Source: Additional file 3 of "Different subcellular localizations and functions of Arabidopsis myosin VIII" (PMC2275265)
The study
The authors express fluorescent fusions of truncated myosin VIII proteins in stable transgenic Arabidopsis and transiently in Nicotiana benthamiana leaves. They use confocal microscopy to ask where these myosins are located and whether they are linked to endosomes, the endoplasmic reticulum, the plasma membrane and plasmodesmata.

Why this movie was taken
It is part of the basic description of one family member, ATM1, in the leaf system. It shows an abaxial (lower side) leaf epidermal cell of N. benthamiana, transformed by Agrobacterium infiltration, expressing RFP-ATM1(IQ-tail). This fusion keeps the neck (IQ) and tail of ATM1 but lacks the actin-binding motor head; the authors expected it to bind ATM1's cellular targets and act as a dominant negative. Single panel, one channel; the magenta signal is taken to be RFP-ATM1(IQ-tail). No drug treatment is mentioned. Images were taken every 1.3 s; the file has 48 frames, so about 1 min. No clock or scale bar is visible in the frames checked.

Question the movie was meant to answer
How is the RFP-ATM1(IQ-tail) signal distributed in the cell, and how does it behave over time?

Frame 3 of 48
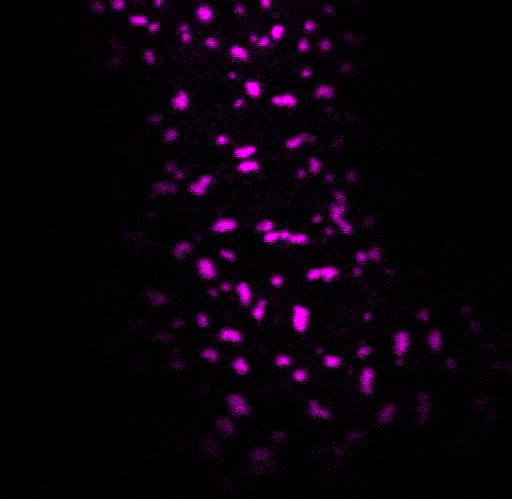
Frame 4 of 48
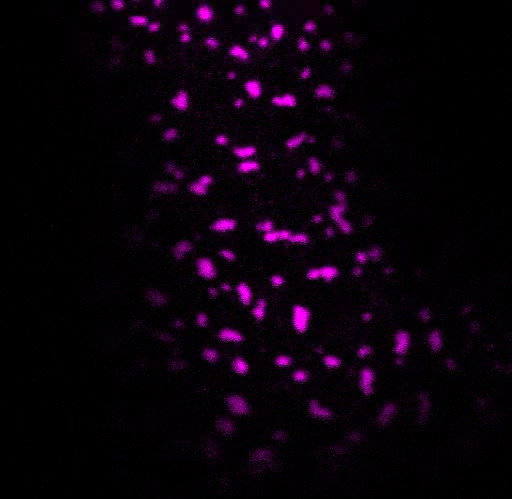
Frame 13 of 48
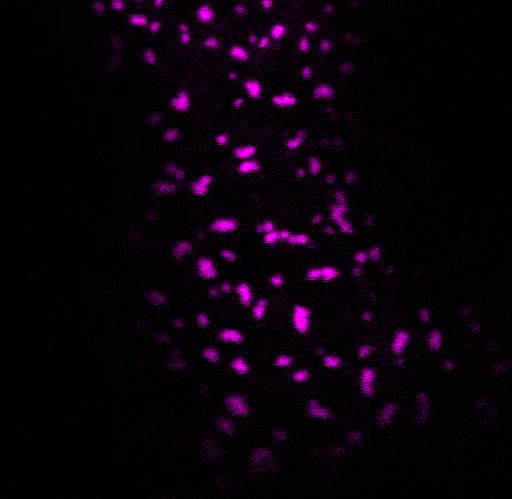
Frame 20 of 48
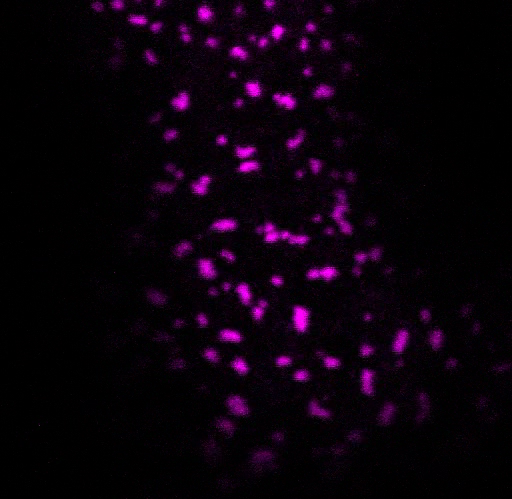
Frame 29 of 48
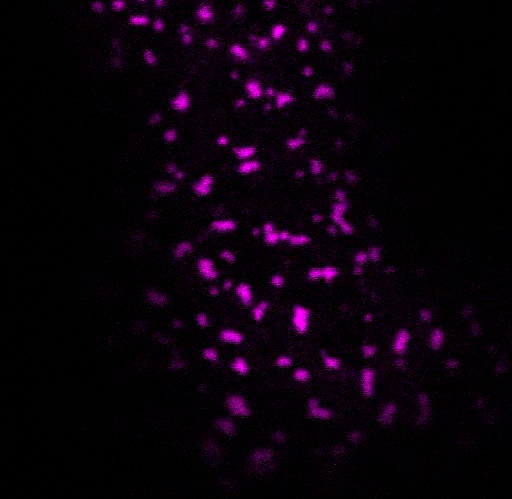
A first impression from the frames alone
A stable cluster rearranges for several frames, then breaks abruptly into a remnant and two dots. Seen: the body keeps its elongated form early on. In the kymograph its near end starts to fade and shift at about frames 13-15. From about frame 17 its outline becomes lumpy and the end lobe tilts, and between frames 20 and 22 two dots separate toward the large neighbour. The brighter dot then holds its place to the end. The bodies close by do not shift with it, so stage drift is unlikely. Inference: a slow loosening followed by a one- or two-frame release looks like a tether or link giving way and the unit being recaptured at a nearby cortical site, not like diffusion or streaming. Collision with a cortical microtubule or a pull along actin could do this. A fusion without a motor head cannot pull on actin itself, so the force would have to come from elsewhere.

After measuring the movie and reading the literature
A still myosin-tail clump turns, then sheds one dot
In a leaf cell full of almost motionless spots of a motorless plant myosin fragment, one clump turned by about 20 degrees over some 8 seconds and then let go of one small dot within one frame, while a second dot that appeared at the same moment probably came from elsewhere.

First, what went against the finding. The first reader saw a clump break into a remnant and two dots. The light does not balance for two dots: after the separation the region carries 1.05-1.09 times its earlier signal, depending on the reference frames, while 57 other bodies have a median of 0.97. Without the fainter dot, 8% of the signal, the ratio is 0.97-1.00. The rise begins in frames 20-21, before the separation. Few pixels are saturated. So the fainter dot probably arrived from elsewhere or from another focal plane. This cannot be settled without a z-stack.

What remains is one real event. RFP-ATM1(IQ-tail), a myosin VIII neck and tail without its motor, marks bright, nearly motionless spots at the cell surface. One lobed clump keeps its direction for 14 frames and turns by about 20 degrees in frames 15-20. Between frames 21 and 22 its left lobe is lost and a dot stands apart, in the largest step change of the movie. Drift is about a pixel or less and no frames are repeated. That dot stays close by to the end; the fainter one wanders and is lost from view after frame 45; the core shifts at frames 25-26.

How common is it? One such event in this movie. Among seven other step-change sites viewed, one lost a tip dot and one took in a dot, but their light budgets are not clean. Turning is not a specific warning: several other elongated bodies change angle, and the tip loss came without a turn. No clear split was found in S5 or S9, but these hold only 18-20 true frames each.

The best explanation is that this clump is a bunch of separate units, one of which was displaced by unlabelled neighbours. The source paper speaks of "dots (or aggregates of dots)", reports from this movie that under 1% of dots move, and shows lobed clumps in Fig 4D. The cause is untested: a snapped tether, a microtubule push, fission of a compartment or a knock by the arriving dot all remain possible. I withdraw passing dots as evidence, since that test was confounded.

The nearest other paper opened, PMC8750215, uses the same fragment and finds that microtubules yield while clusters barely move. Turning and shedding are not described in the passages I read. With one event and no marker, this is a modest addition.

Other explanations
1. Focus: dots, or dot 2 alone, come into the plane. About 35% for dot 2 (included in the 65% that it is additional); about 7% for the whole event, because the lobe is lost as dot 1 appears and light balances for that pair.
2. Collision: the incoming dot 2, or its carrier, knocks dot 1 off. About 10%. For: total rises in frames 20-21, just before release. Against: turning started at frame 15. My test for faint passing dots gave 4 of 6 frames, a level seen in 3.3% of windows and 6 of 54 bodies, but the detections run on from frame 18 to 48 and include the displaced pieces, so it is not evidence.
3. Fission of one membrane compartment, about 12%. For: dot 1 budget. Against: lobes visible from frame 1. Needs a membrane marker.
4. Cortical microtubule pushes it, about 8%. In PMC8750215 microtubules hit these clusters, but clusters show very little lateral movement. Not testable here.
5. A tether snaps and the piece is recaptured (first reader), about 8% as a distinct mechanism. For: gradual turn then a jump; dot 1 stays. Against: dot 2 is not captured and is probably not from the body. No force or tether readout.
6. Drift, splice or bleaching, under 1%.

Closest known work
PMC2275265 (source, opened): same movie; aggregates of dots, under 1% motile; no splitting described.
PMC8750215 (opened, results/discussion passages): nearest other paper; same fragment in N. benthamiana, very little cluster movement, microtubules slow, detach or retract on collision. No cluster turning or shedding in what I read. Left as new: 1 clump that turns and sheds a dot.
PMC5100027 (opened, keyword passages): stable ER-PM contact puncta in leaf epidermis; other proteins, no split in the passages read.
PMC10357013 (opened, keyword passages): ATM1 in root; no cluster dynamics in the passages read.
PMC6355705, PMC4033215: seen only as search results.

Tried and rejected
Conservation of light through a split into two dots: came out against; my earlier statement that the whole event balances is withdrawn. Saturation as the reason for the gain: not enough saturated pixels. Passing dots as trigger: test confounded, claim withdrawn. Turning as a specific forewarning: not supported; by the automatic measure 9 of 25 elongated bodies, including this one, change angle by 12 deg or more, though one (364,351) is an artefact of rounding and others may be shape changes; the (310,138) tip loss came without a turn. Drift and splices: rejected. Repeats in S5/S9: underpowered. Microtubule, actin, membrane-fission and tether tests cannot be run on a one-channel movie.

